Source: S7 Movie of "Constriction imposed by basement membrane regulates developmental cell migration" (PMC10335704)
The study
The authors change the stiffness of the basement membrane around the Drosophila egg chamber and study how border cells migrate between the nurse cells inside it. They use laser cuts to estimate cortical tension in the nurse cells and in the surrounding follicle cells.

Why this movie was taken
It belongs to a baseline series in control egg chambers, in which contacts between nurse cells were cut at stages from early stage 9 to stage 10. Which stage this movie shows is not stated. Live egg chamber, single panel, grey scale: Resille-GFP marks cell membranes. One contact (bond) between two nurse cells is targeted with a pulsed 355 nm UV laser; cuts were made perpendicular to the anterior-posterior axis. Spinning disk confocal, 100x objective, one image every 0.5 s. The methods give imaging from 3 s before to 10 s after the pulse; the printed clock runs from 0.00 to 13.50 s. Scale bar 10 µm. The bright spots inside the cells are not identified in the paper.

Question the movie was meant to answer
How do the targeted contact and the vertices at its ends behave after the laser pulse, as a readout of nurse cell cortical tension?

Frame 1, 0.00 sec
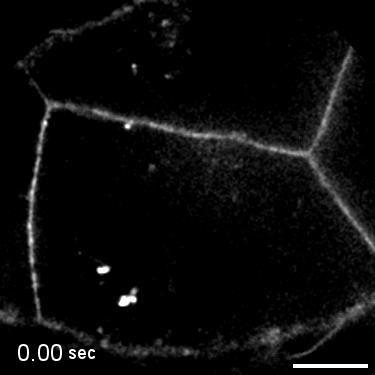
The egg chamber holds a germline cyst, 15 nurse cells plus the oocyte, enclosed by a follicle epithelium and its basement membrane. Nurse cells make RNA, proteins and organelles and send them to the oocyte through ring canals. Border cells later squeeze between them, so nurse cell cortical tension helps set how easily the migrating cluster can push neighbours apart.

Under each membrane lies an actomyosin cortex that tends to shorten the contact, while cytoplasmic pressure, adhesion and neighbouring cells resist. The laser should break that balance locally: if the contact carries tension, its end vertices should move apart, initially at a speed set by tension relative to viscous drag.

At this point the system is intact. Resille-GFP outlines one very large nurse cell and parts of its neighbours, and the roughly 35 µm contact along one side, probably the target, runs unbroken between two three-way vertices. It undulates slightly while the two contacts at its far vertex are nearly straight, perhaps because it carries less tension or tilts through the focal plane; a still image cannot decide. The fuzzier outer boundaries are probably where nurse cells meet the follicle layer. The bright spots inside the cells could be membrane-bearing vesicles, but their identity is unknown.

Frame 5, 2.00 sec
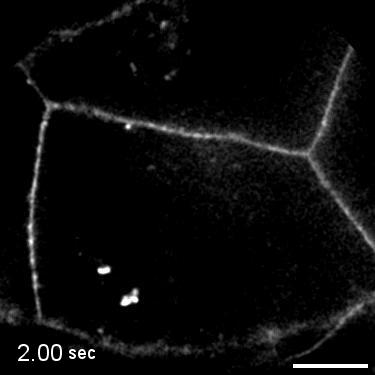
The nurse cells hold a mechanical steady state over these 2 s, and the probable target contact is still uncut, as expected if the pulse comes about 3 s into the recording. Its two end vertices keep their roughly 35 µm separation, and the neighbouring contacts keep their angles. This stillness does not mean the cortex is slack: contractile cortices pulling on a vertex can balance one another, and only a cut would expose that tension. It does give a quiet baseline, so that rapid vertex separation later could be assigned to the cut rather than to ongoing drift.

The contact's gentle undulation also persists, so it is probably a standing shape rather than a passing ripple, though tilt remains possible. Inside the large cell, the unidentified bright bodies shift by only a few tenths of a micrometre, so there is no sign of vigorous cytoplasmic flow around them.

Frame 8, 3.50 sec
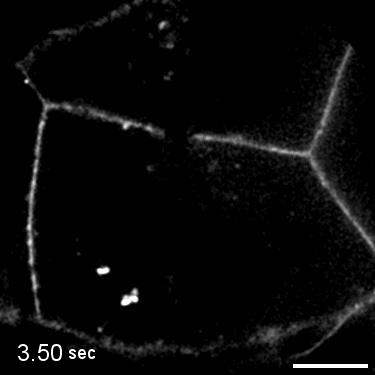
The pulse has severed the cortical link between two nurse cells, confirming that the long contact was the target, and the remaining network has begun to pull its ends apart. The contact is intact at 3.00 s; by 3.50 s Resille-GFP is missing over nearly 4 µm near its middle. Its end vertices have separated by about 0.4 µm within this half second, against earlier jitter of 0.1 µm or less. This suggests the contact carried tension despite its undulation: actomyosin in the adjoining contacts probably now pulls without its counterweight, slowed by viscous drag.

The gap is about ten times wider than the vertex displacement and its signal loss extends slightly into the cytoplasm, so ablation or bleaching probably accounts for much of it; vertex movement is the better tension readout. The far stump is also straighter, perhaps as it is drawn toward its vertex. The unidentified bodies elsewhere barely move, so the mechanical response is local, with no visible cytoplasmic surge.

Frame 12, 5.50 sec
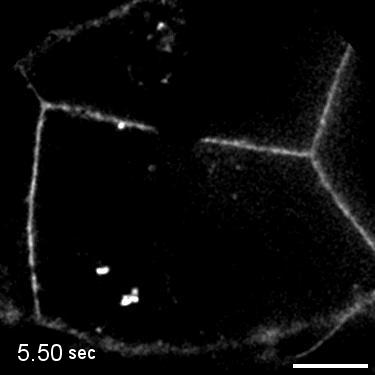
The cut nurse cell contact keeps recoiling, but its end vertices now move more slowly, as expected when stored tension dissipates against drag and the remaining contacts take up the load. The vertices separate by roughly another 0.7 µm over 2 s, so the mean speed is 0.3-0.4 µm/s, against about 0.8 µm/s just after the pulse. At the far vertex, the angle between the two intact contacts opens from about 120° before the cut to nearly 135°, as expected once the third pull is weakened.

The two stumps are also shortening. The gap in Resille-GFP widens from nearly 4 to about 6.5 µm, roughly four times the added vertex separation. Bleaching alone would not explain this: on one stump, a bright spot at the membrane moves toward its vertex by about 0.6 µm, between the movement of the vertex (about 0.3 µm) and that of the cut end (about 1.4 µm). This gradient suggests that contraction or elastic recoil is spread along the contact, probably in its actomyosin cortex. The gap shows no refilling. The bright bodies deeper in the large cell stay put, but granules in the neighbouring cell near the cut shift by about half a micrometre, partly in step with the recoiling vertex.

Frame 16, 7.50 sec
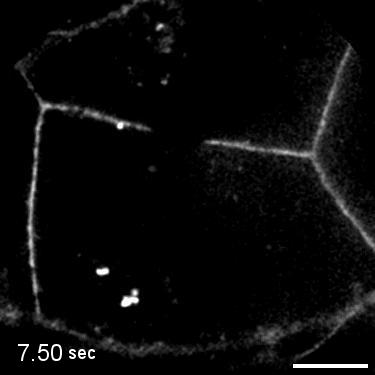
The recoil of the cut contact is decaying: its end vertices separate by only about 0.2 µm more over these 2 s, against roughly 0.7 µm in the previous 2 s. The angle between the intact contacts at the far vertex reaches about 140°, so the two now pull more nearly against each other. This continued slowing fits viscoelastic relaxation, with the adjoining nurse cell cortices approaching a new force balance.

Both stumps retreat by a similar amount, about 0.5 µm at each free end. On the one with the bright membrane spot, the spot and its vertex both shift by only 0.1-0.2 µm, so the shortening is concentrated between the spot and the cut. The opposite stump also shortens, by roughly 0.4 µm relative to its vertex. The spread-out contraction I inferred earlier therefore does not clearly persist. Local cortical retraction, the two membranes separating, or the free end tilting out of focus could each explain the loss.

The gap in Resille-GFP reaches about 7.5 µm without visible repair, while the bright bodies deeper in the large cell barely move, again arguing against bulk cytoplasmic flow there.

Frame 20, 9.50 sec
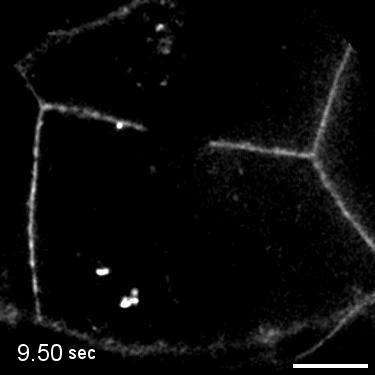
The network around the cut contact is close to a new force balance: its end vertices separate by only about 0.2 µm over these 2 s, not far above measurement jitter. Most stored cortical tension has therefore probably dissipated. The two intact contacts at the far vertex have stopped opening and still meet at an obvious bend, near 138°, although a completely slack stump should let them straighten if tension alone set their shape. Nurse cell contacts are deep sheets, so uncut membrane above and below this plane probably still pulls, while pressure and adhesion also hold the cells in shape.

The free ends continue to retreat, widening the Resille-GFP gap to nearly 9 µm. The bright membrane spot barely moves while its stump loses about 0.6 µm beyond it. The opposite stump shortens by slightly less, so both cut ends are still shrinking back locally. Loss thus outlasts vertex recoil, through cortical retraction, membrane separation or tilt out of focus. No resealing is visible.

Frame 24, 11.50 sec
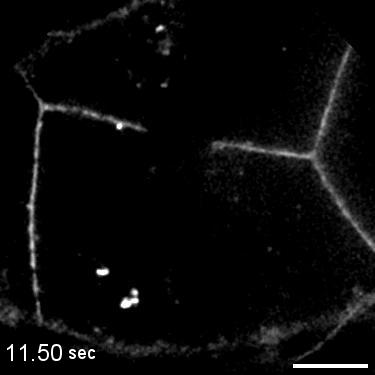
The nurse cell network has essentially reached its new mechanical balance: the end vertices of the cut contact separate by no more than about 0.1 µm over these 2 s, which is within measurement jitter. The vertex response was therefore fast at first and is now flat, so this plane shows little remaining recoil. A plateau does not mean the cortices are slack, because the intact contacts can still pull against one another.

What still changes is the cut edge. The stump with the bright membrane spot has stopped shortening, while the free end of the opposite stump retreats by roughly 0.4 µm. From about 10 s its outermost few micrometres also become fainter, blunter and slightly broader, while the same contact nearer the vertex keeps its signal, so general bleaching is not the cause. The two apposed nurse cell membranes may be peeling apart there, or excess membrane may be gathering as cortex retracts; a tilted sheet edge could look similar. The Resille-GFP gap is now about 9 µm, and no membrane visibly bridges it.

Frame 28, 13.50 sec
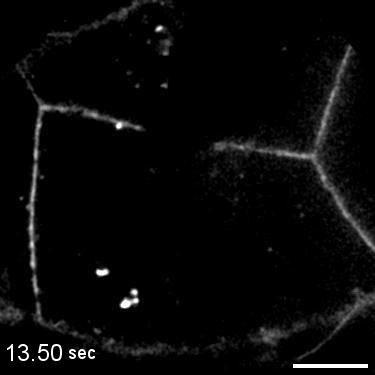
The nurse cells end the recording in a mechanical plateau: the cut contact's end vertices shift by only about 0.1-0.2 µm over these 2 s, little more than jitter. Since the pulse they have separated by about 1.6 µm, some 5% of the contact's length, mostly early. This supports cortical tension in the contact, relaxing against viscous drag. Turning the initial recoil speed into relative tension across stages requires assuming similar drag, so this single cut gives no absolute value.

The free ends each retreat by a few tenths of a micrometre, leaving a gap of nearly 10 µm. The bright membrane spot stays put. On the opposite stump, the faint and blunt region now takes in about the outer 5-6 µm, while the part near the vertex loses little signal; slack or separating membranes, or a tilted edge, probably explain it. No repair is visible within about 10 s. That is not surprising: in wounded fly embryos, actin gathers at the wound edge only about 60 s after injury (PMC10036328).

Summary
Drosophila nurse cells press against one another inside the egg chamber. At each contact, two actomyosin cortices probably pull on the end vertices, balanced by neighbouring contacts, pressure and adhesion. Until 3.00 s this balance held, with a slightly wavy contact about 35 µm long. By 3.50 s the laser had severed it, and its vertices had already separated by about 0.4 µm. They moved roughly 0.7 µm further by 5.50 s and 0.2 µm by 7.50 s, then levelled off near 1.6 µm in total. At the far vertex, the angle between the intact contacts opened from about 120° to nearly 140° by 7.50 s and then held. This decay fits tension relaxing against viscous drag as intact contacts took up the load. The free membrane ends retreated much further, opening the Resille-GFP gap from nearly 4 to nearly 10 µm without visible repair. Such resting tension is part of what border cells must probably push against when they squeeze between nurse cells, though no border cell migration is seen here.

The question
The contact breaks between 3.00 and 3.50 s, and its end vertices move apart, fast at first and then more slowly. The movie shows this clearly: compare 0.00, 3.50, 7.50 and 13.50 s. Both vertices end up displaced, by roughly 0.8 µm each, so the contact most likely carried tension. As a measure of that tension the answer is partial. Half-second sampling gives only a rough initial speed, about 0.8 µm/s or more, and unknown drag prevents conversion to force. The gap is a poorer readout, because ablation, bleaching and membrane retreat enlarge it. One cut of unstated stage cannot show how tension changes with development. Cuts also differ: the control nurse cell contact in S8 Movie of the same study separates by about 3.4 µm, twice as far as this one.

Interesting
1. The bright membrane spot comes only 0.2-0.3 µm closer to its vertex, almost all of it by 5.50 s, and then stays about 10.3 µm away, while the segment between spot and cut shrinks by about 2 µm. This favours local retraction or membrane separation over uniform contraction, except briefly after the cut. Moderately sure; tilt remains possible. Test: fast z-stacks with myosin and membrane markers.

2. Granules in the neighbouring cell near the cut move about half a micrometre along the contact, with the recoiling vertex, and 0.5-1.2 µm toward the contact, most for the nearest one. A small spot in the large cell beside the opposite stump moves over 1 µm away from the contact, while deeper bodies shift about 0.3-0.5 µm the same way, so part of this is shared drift. The rest could be slow flow across the opening; nurse cells can differ in pressure (PMC7703951). Low confidence. Test: track tracer particles in mock-cut and cut cells.

3. Intact contacts change their curve as the vertices move: one at the far vertex bows more (from about 0.1 to 0.3 µm), and the long contact at the other vertex flattens (from about 1.4 to 0.9 µm). Both fit ends pulled outward while the middles stay almost in place, so no pressure change is needed. Moderate confidence. Test: measure curvature in three dimensions, then cut those contacts.

